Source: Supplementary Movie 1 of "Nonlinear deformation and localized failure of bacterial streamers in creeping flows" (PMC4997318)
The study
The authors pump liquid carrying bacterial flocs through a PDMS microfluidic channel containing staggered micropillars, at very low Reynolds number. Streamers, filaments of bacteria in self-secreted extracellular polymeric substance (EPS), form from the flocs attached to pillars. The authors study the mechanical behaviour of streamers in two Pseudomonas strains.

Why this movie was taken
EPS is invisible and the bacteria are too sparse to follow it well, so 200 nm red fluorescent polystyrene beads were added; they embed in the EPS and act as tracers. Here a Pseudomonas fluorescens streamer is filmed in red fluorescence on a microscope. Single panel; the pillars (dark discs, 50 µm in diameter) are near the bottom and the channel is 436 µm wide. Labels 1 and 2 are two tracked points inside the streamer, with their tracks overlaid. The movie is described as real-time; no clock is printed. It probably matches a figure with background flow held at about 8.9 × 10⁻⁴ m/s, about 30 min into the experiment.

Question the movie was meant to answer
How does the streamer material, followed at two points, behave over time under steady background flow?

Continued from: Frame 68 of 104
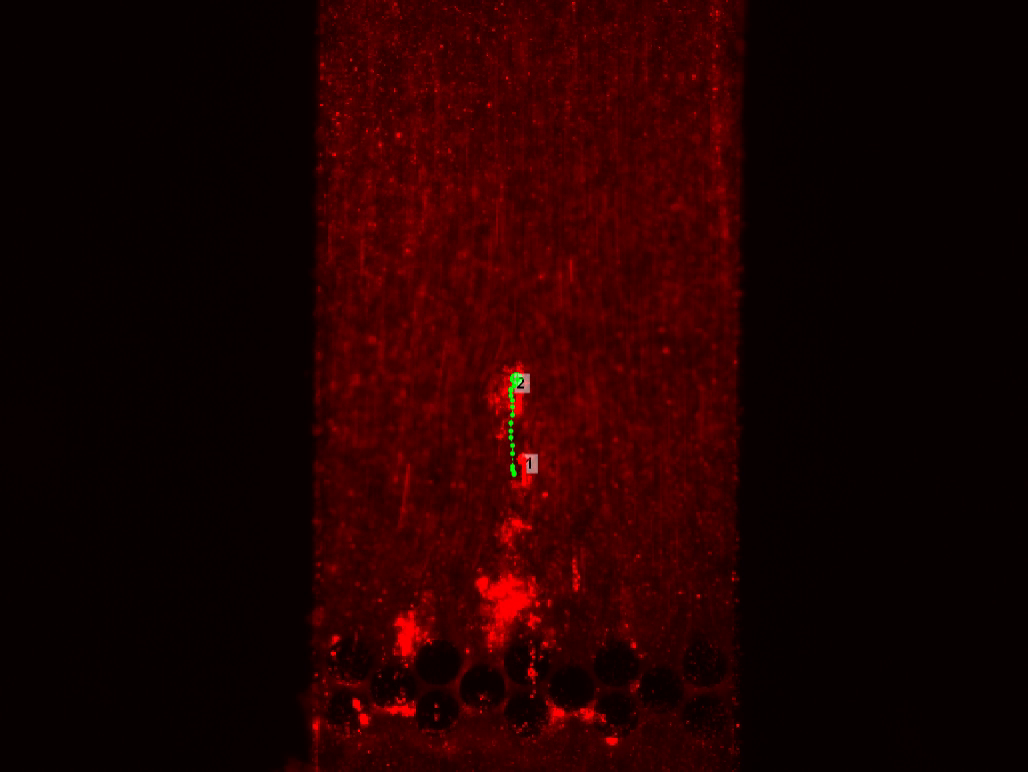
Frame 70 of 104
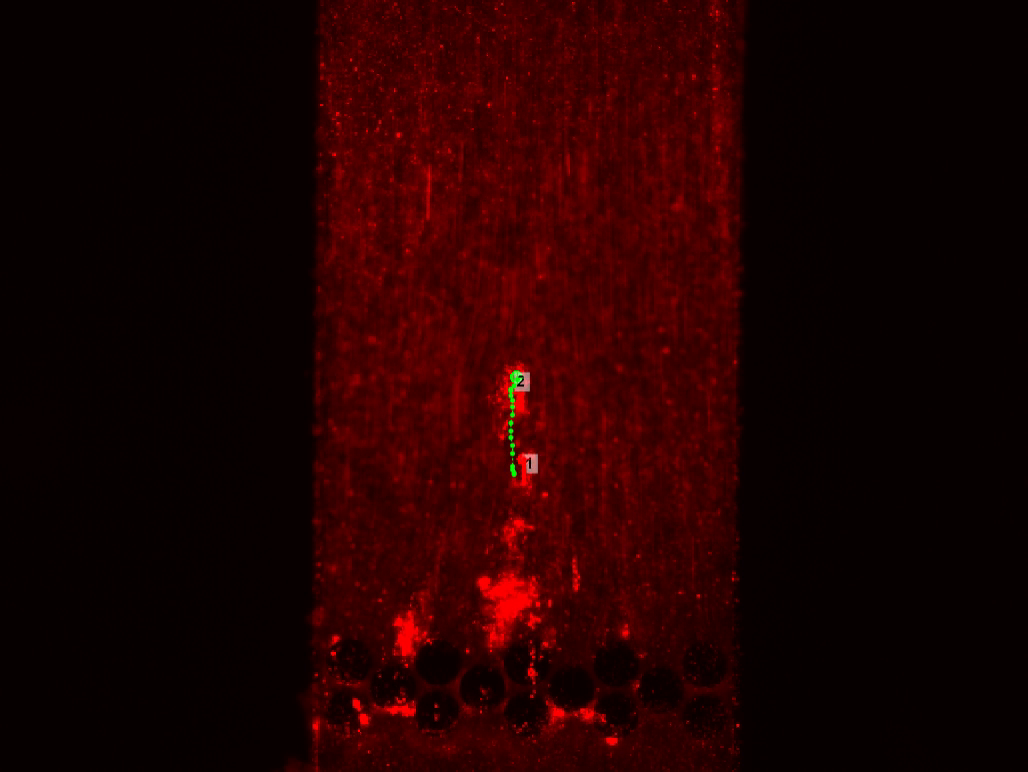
The streamer's weak section is barely creeping under undiminished flow. Point 2 advances only about 2 µm over two frames, slower than the 2 µm per frame of the last interval, and point 1 does not measurably move, so their separation grows by just a few percent. A free particle alongside covers roughly 150 to 160 µm per frame, so a lull in flow is an unlikely cause of the slowdown.

The resistance more probably lies in the streamer, through EPS strands aligning and tightening or material bunching at the tip, and these frames cannot separate the two. Neither point recoils, so the extension is still held.

The bead cluster between the root and point 1 looks sparser and the distal patch a little narrower. Both fit matrix thinning as it is drawn out, but beads leaving focus could do the same. The root and captured floc stay anchored, and nothing has broken.

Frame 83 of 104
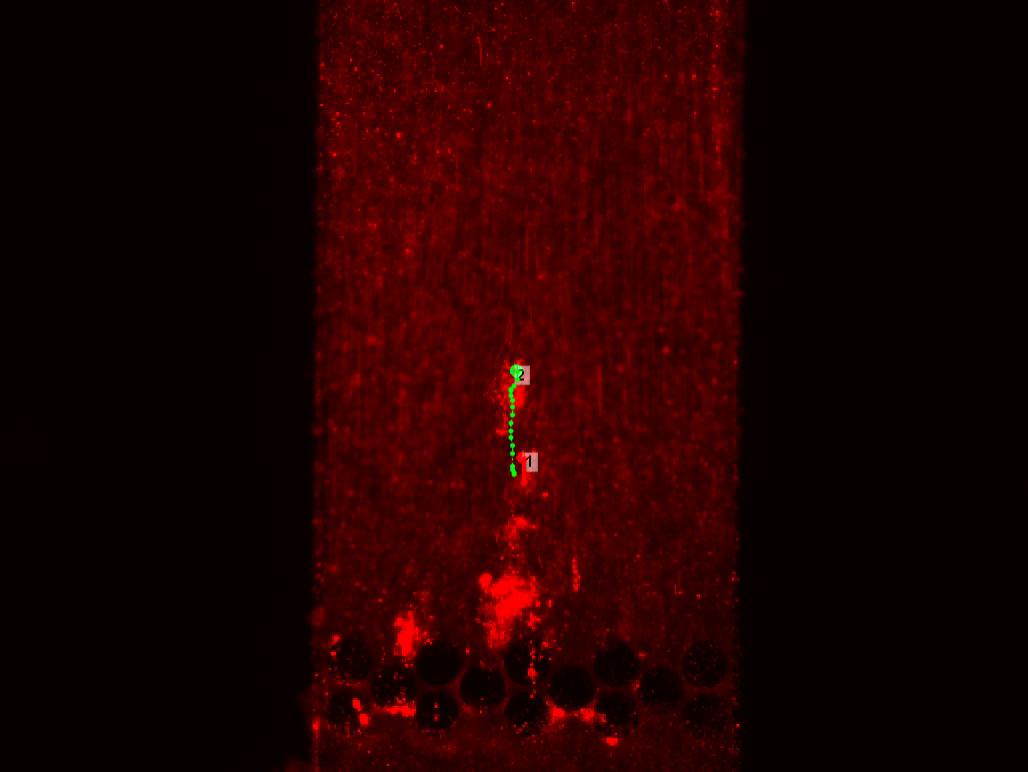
The streamer's matrix is still yielding slowly, and for the first time since the fast stretching its anchorage gives as well. Point 2 advances about 6 µm over 13 frames, roughly 0.5 µm per frame, and point 1 about 2 µm, so their separation grows by about 5%. Around frames 79 to 81 the root, the captured floc and the nearer bead cluster all slide about 2 µm downstream together and stay there, while the neighbouring mass and the beads beside the root do not move. Point 1's small gain is therefore no more than the slip of the whole base, and only the section beyond it clearly lengthens. The root's grip on the pillars has probably slipped slightly rather than failed.

Free particles still streak tens of micrometres within a frame, and neither point springs back. The strand keeps the length gained in the fast phase and adds a little more under load. That fits viscoelastic creep: a few EPS crosslinks probably still slip while stretched strands carry most of the drag. The outermost beads hardly advance, so point 2 is still closing on the tip, and obstruction there remains an alternative to stiffening. A small bead cluster becomes clearer on the flank between the two points late on, either newly caught material or strand coming into focus.

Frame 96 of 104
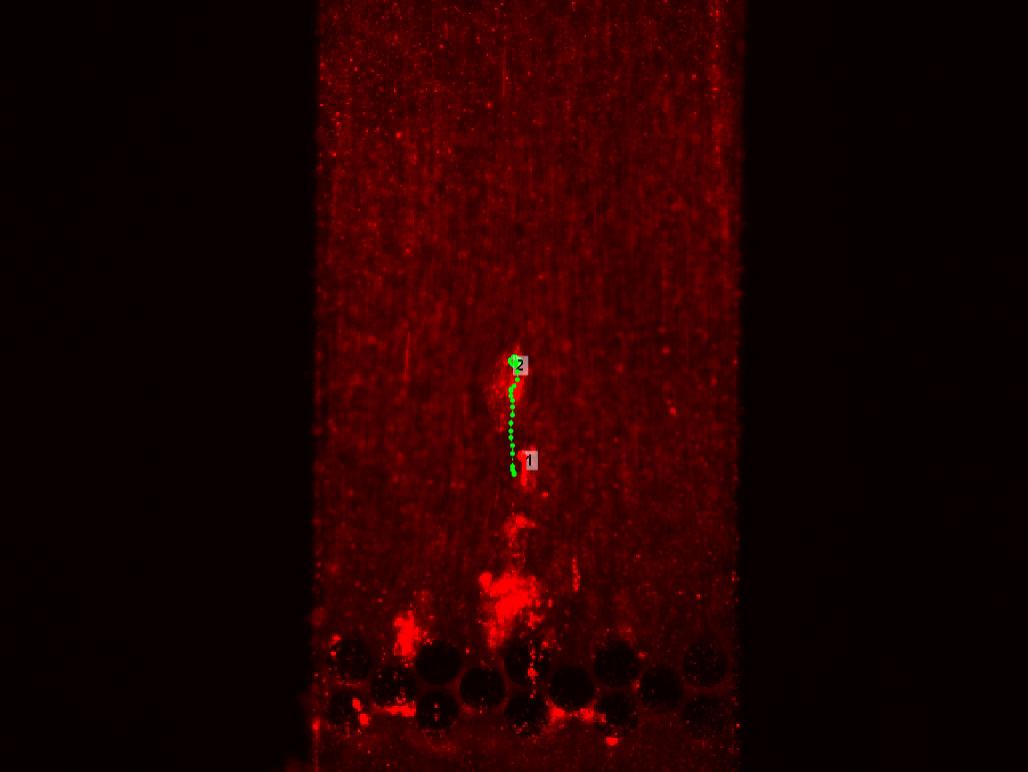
The streamer's weak section keeps creeping, slightly faster than in the last interval. Point 2 advances about 10 µm over 13 frames, roughly 0.8 µm per frame and fairly evenly, while point 1 gains only 1 to 2 µm, so their separation grows by nearly a tenth. The captured floc and nearer bead cluster move about 1 µm and the root less, so point 1 is again carried little farther than the base behind it. Slow, unrecovered lengthening under sustained drag fits viscous flow of the EPS, with crosslinks probably slipping and re-forming while the drawn-out strand still carries the load.

The outermost visible beads now move downstream by a similar distance to point 2, which weakens the idea that the tip is blocking it and leaves strand tightening as the likelier restraint. The small bead cluster on the flank has become diffuse again, so it was more probably strand turning through focus than new material. Nothing has visibly broken.

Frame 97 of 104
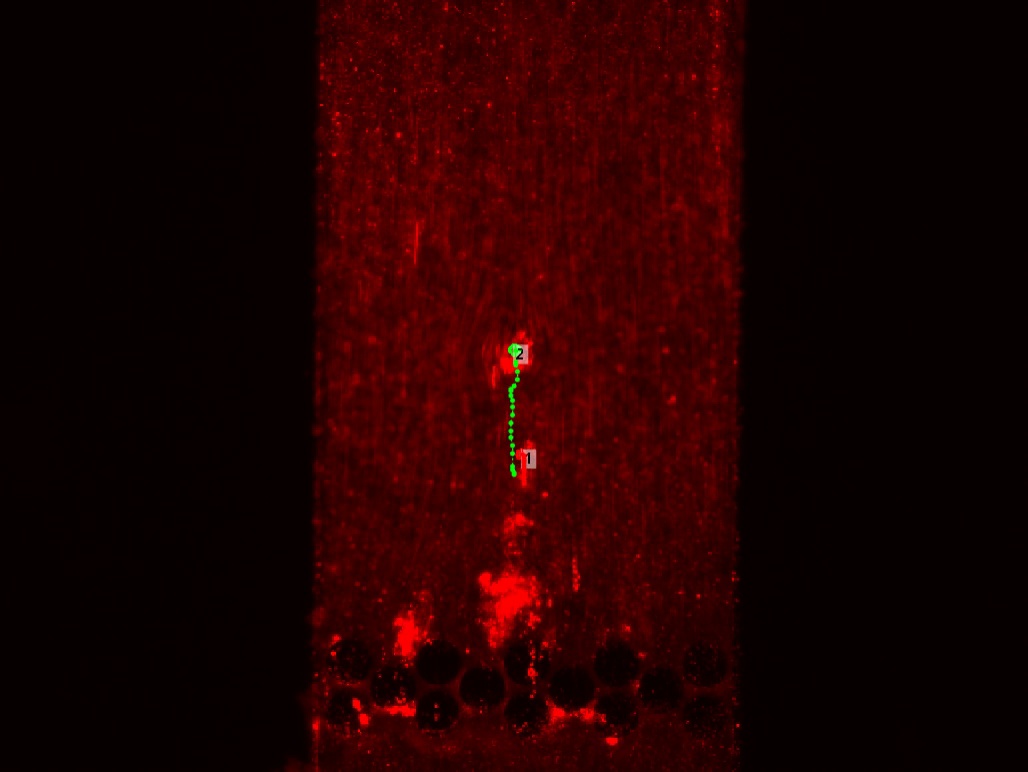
The streamer's weak section abruptly yields again, and the distal patch collapses forward. Point 2 jumps about 11 µm downstream in this single frame, after averaging 0.8 µm per frame, while point 1 gains about 2 µm, so their separation grows by nearly a tenth at once. The trailing beads on the patch's flank leap about 40 µm, whereas its leading edge advances only about 15 µm, so the patch shortens and becomes compact and bright. The nearer bead cluster is also drawn about 2 µm downstream and a little sideways, while the root and captured floc hardly move. What is probably a single free particle covers roughly 110 µm per frame, within its earlier range, so a surge in flow is an unlikely cause.

A load-bearing strand holding the trailing flank has probably slipped or broken, letting that side fly forward and passing its load to the strand through point 1, which would explain the pull on the nearer cluster. The strand tightening I favoured was therefore at best a temporary brake. The gathering of beads already present can account for much of the brightening, although a turn into focus may add to it; no clump is seen arriving. Point 2 still lags the liquid, and the pull on the strand behind it shows that it is still tethered.

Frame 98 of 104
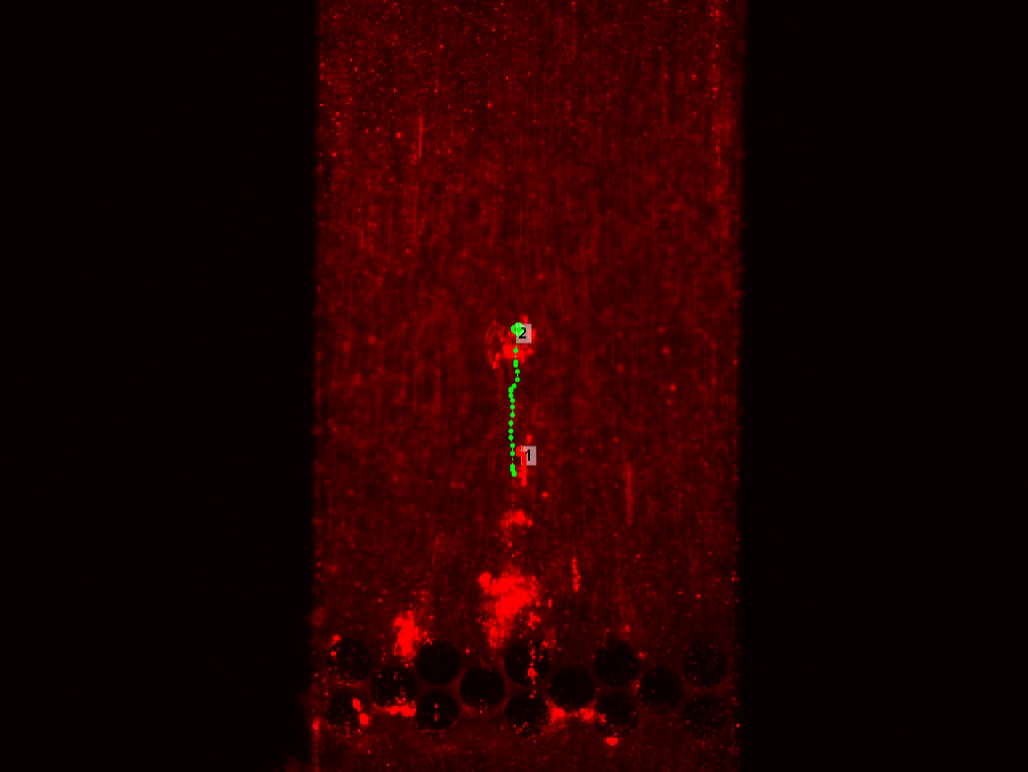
The streamer's weak section keeps yielding fast, with load now reaching farther back along the strand. Point 2 advances about 21 µm in this frame, roughly double its previous jump, while point 1 gains about 3 µm, so their separation grows by about a sixth. The nearer bead cluster is pulled a further 2 µm downstream, about 4 µm in two frames, while the root and captured floc stay essentially fixed. The strand between root and cluster is therefore being stretched too, so a tether must still transmit force from the patch. What is probably the same free particle again covers about 110 µm, so a flow surge does not explain the change.

With steady drag, each EPS strand that slips or breaks probably loads the remaining ones harder, so the runaway yielding I discounted earlier looks plausible now. The whole distal patch travels, its flank and leading edge by about 15 to 20 µm and its core slightly less, so the tip is no longer holding it back. Point 2 outpaces these neighbours, so the patch is deforming or turning, and part of point 2's doubling is that rotation rather than faster yielding. No bead-marked strand is clearly visible between the points.

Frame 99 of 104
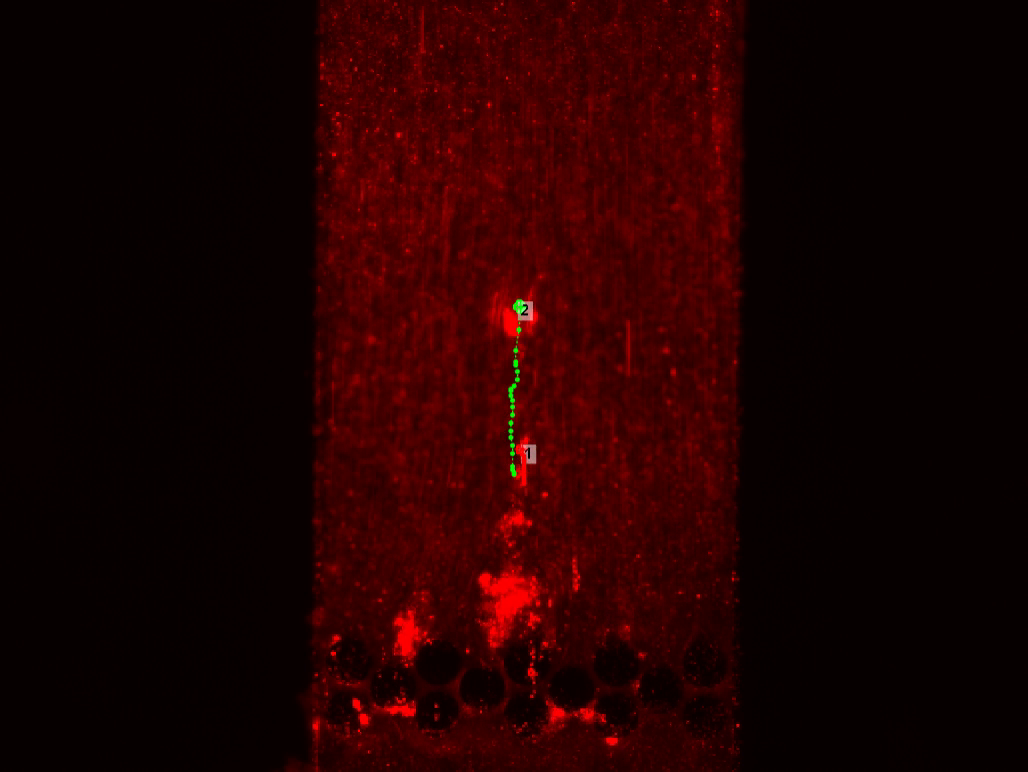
The streamer's weak section is now yielding at an accelerating rate, as expected of a strand nearing failure. Point 2 advances about 23 µm, only slightly more than in the last frame, but the body of the distal patch roughly doubles its pace: its dense core moves about 30 µm, its leading edge about 25 µm and its flank up to 35 µm. Point 1 again gains 2 to 3 µm, so the two points separate by about another sixth. A free particle near the channel side still covers about 110 µm, which argues against a flow surge.

The beads on the patch's flanks smear along the flow, as expected if they now move appreciably during one exposure. The dragged matrix has probably gathered into a compact body pulling on a very thin EPS tether.

Complete separation is not established, because the patch is still slower than the free particle and point 1 does not recoil. The bead cluster nearer the pillars looks more diffuse and keeps most of its recent downstream pull, giving back only about 1 µm, so the strand behind the patch is probably still under tension. The root and captured floc hold.

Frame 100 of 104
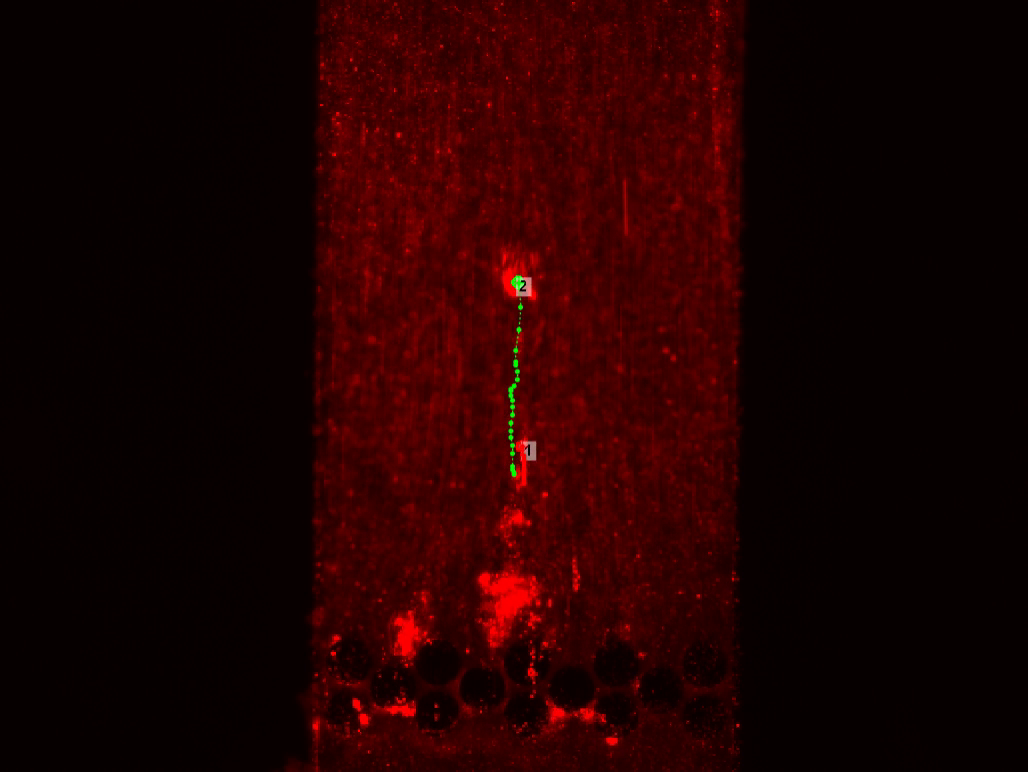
The streamer's weak section keeps failing, and the distal patch now outruns its own tracking point. Point 2 advances about 25 µm and point 1 about 3 µm, so their separation grows by roughly a seventh. The dense core and the leading beads, however, travel about 40 to 45 µm, and the core draws level with point 2. The patch is therefore probably turning or deforming as its EPS support weakens.

Part of the larger step may not come from the streamer: a free particle near the channel side covers about 145 µm, up from about 110, yet its streak is no longer. That suggests a longer interval between frames rather than clearly faster flow.

The patch still lags the liquid, and point 1 does not recoil, so a thin, untagged tether may persist, although no bead-marked strand confirms it. The root and captured floc hold, and the nearer bead cluster stays in its pulled-out position, which keeps the failure local.

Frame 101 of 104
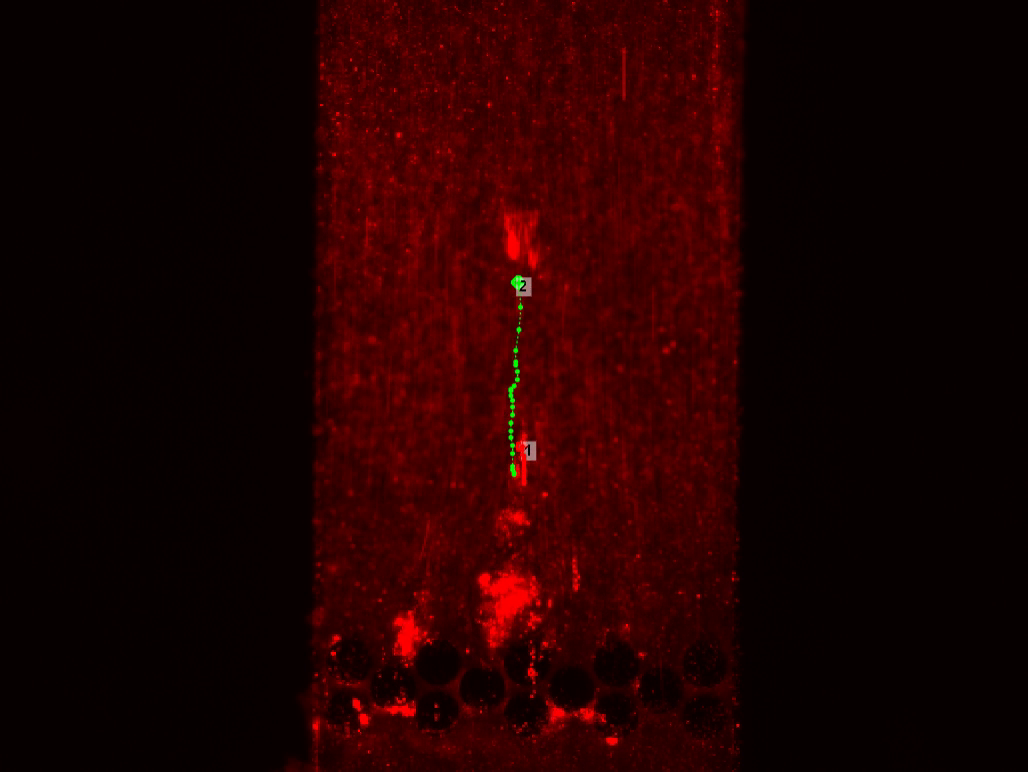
The streamer's distal patch is still being pulled away downstream, now at a steady pace rather than a faster one. Its dense core and leading edge advance about 35 to 40 µm and a flank bead about 30 µm, so the patch is still deforming or turning slightly. A free particle near the channel side covers about 135 µm, so the patch still lags faster liquid, although its depth and bulk could slow it even without a tether. Its beads smear along the flow, as expected at this speed.

Both tracked points stop exactly where they were while the patch moves on, so tracking has ended and point 2 no longer reports strain.

Beads just beyond point 1 seem to edge a few micrometres downstream, and none recoil. That fits a residual, untagged EPS tether, or highly viscous matrix with little elastic tension left to release. Separation remains unproven; the root, captured floc and nearer bead cluster hold.

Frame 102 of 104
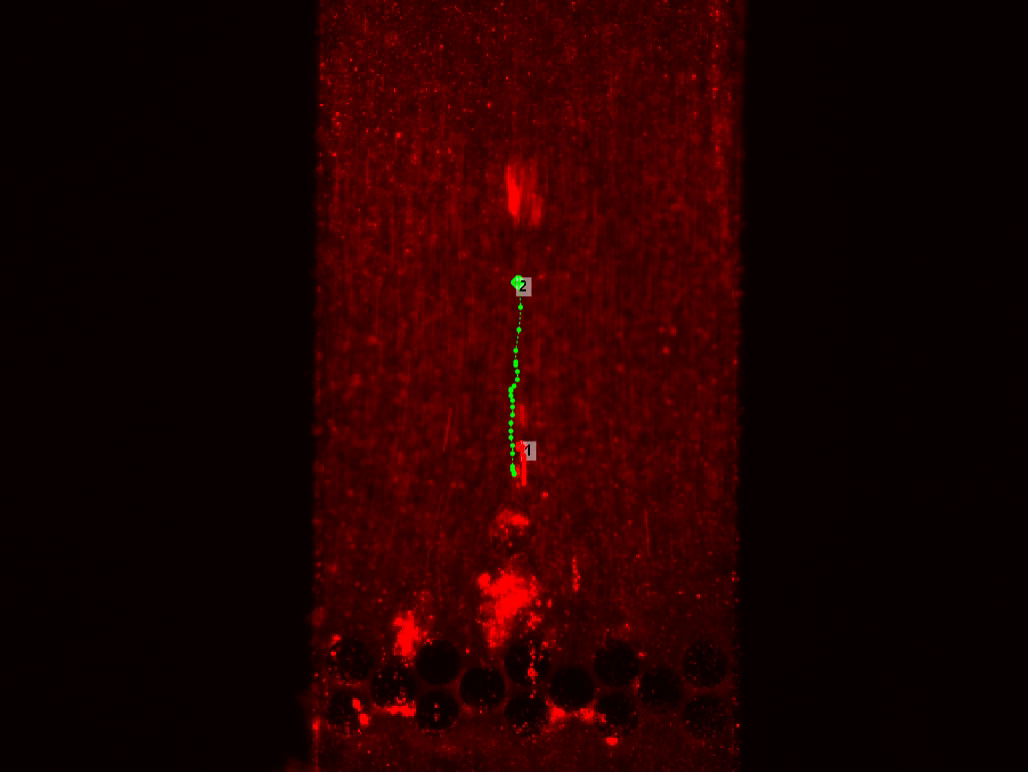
The streamer's tether has probably parted in this frame. The distal patch moves somewhat faster again: its dense core and flank advance about 45 µm and its leading edge closer to 50 µm, up from 35 to 40. What is probably one free particle covers about 115 µm, so a surge in flow is not evident. The patch is lengthening slightly along the flow, although its beads also smear more during each exposure.

The stump now moves the other way. The nearer bead cluster, drawn downstream over the preceding frames, springs back about 2 µm toward the root, while the root and the neighbouring mass stay still. Elastic recoil of this kind is expected when a stretched EPS strand loses its load, though a tilt of the cluster could contribute.

A faint bead cluster just beyond point 1 appears some 15 to 20 µm farther downstream, if it is the same material. With the stump retracting behind it, the break probably lies close to point 1, and this material is being carried off. No bead-marked strand links it to the patch, so the exact place and moment of separation remain unproven. The root and captured floc stay anchored.

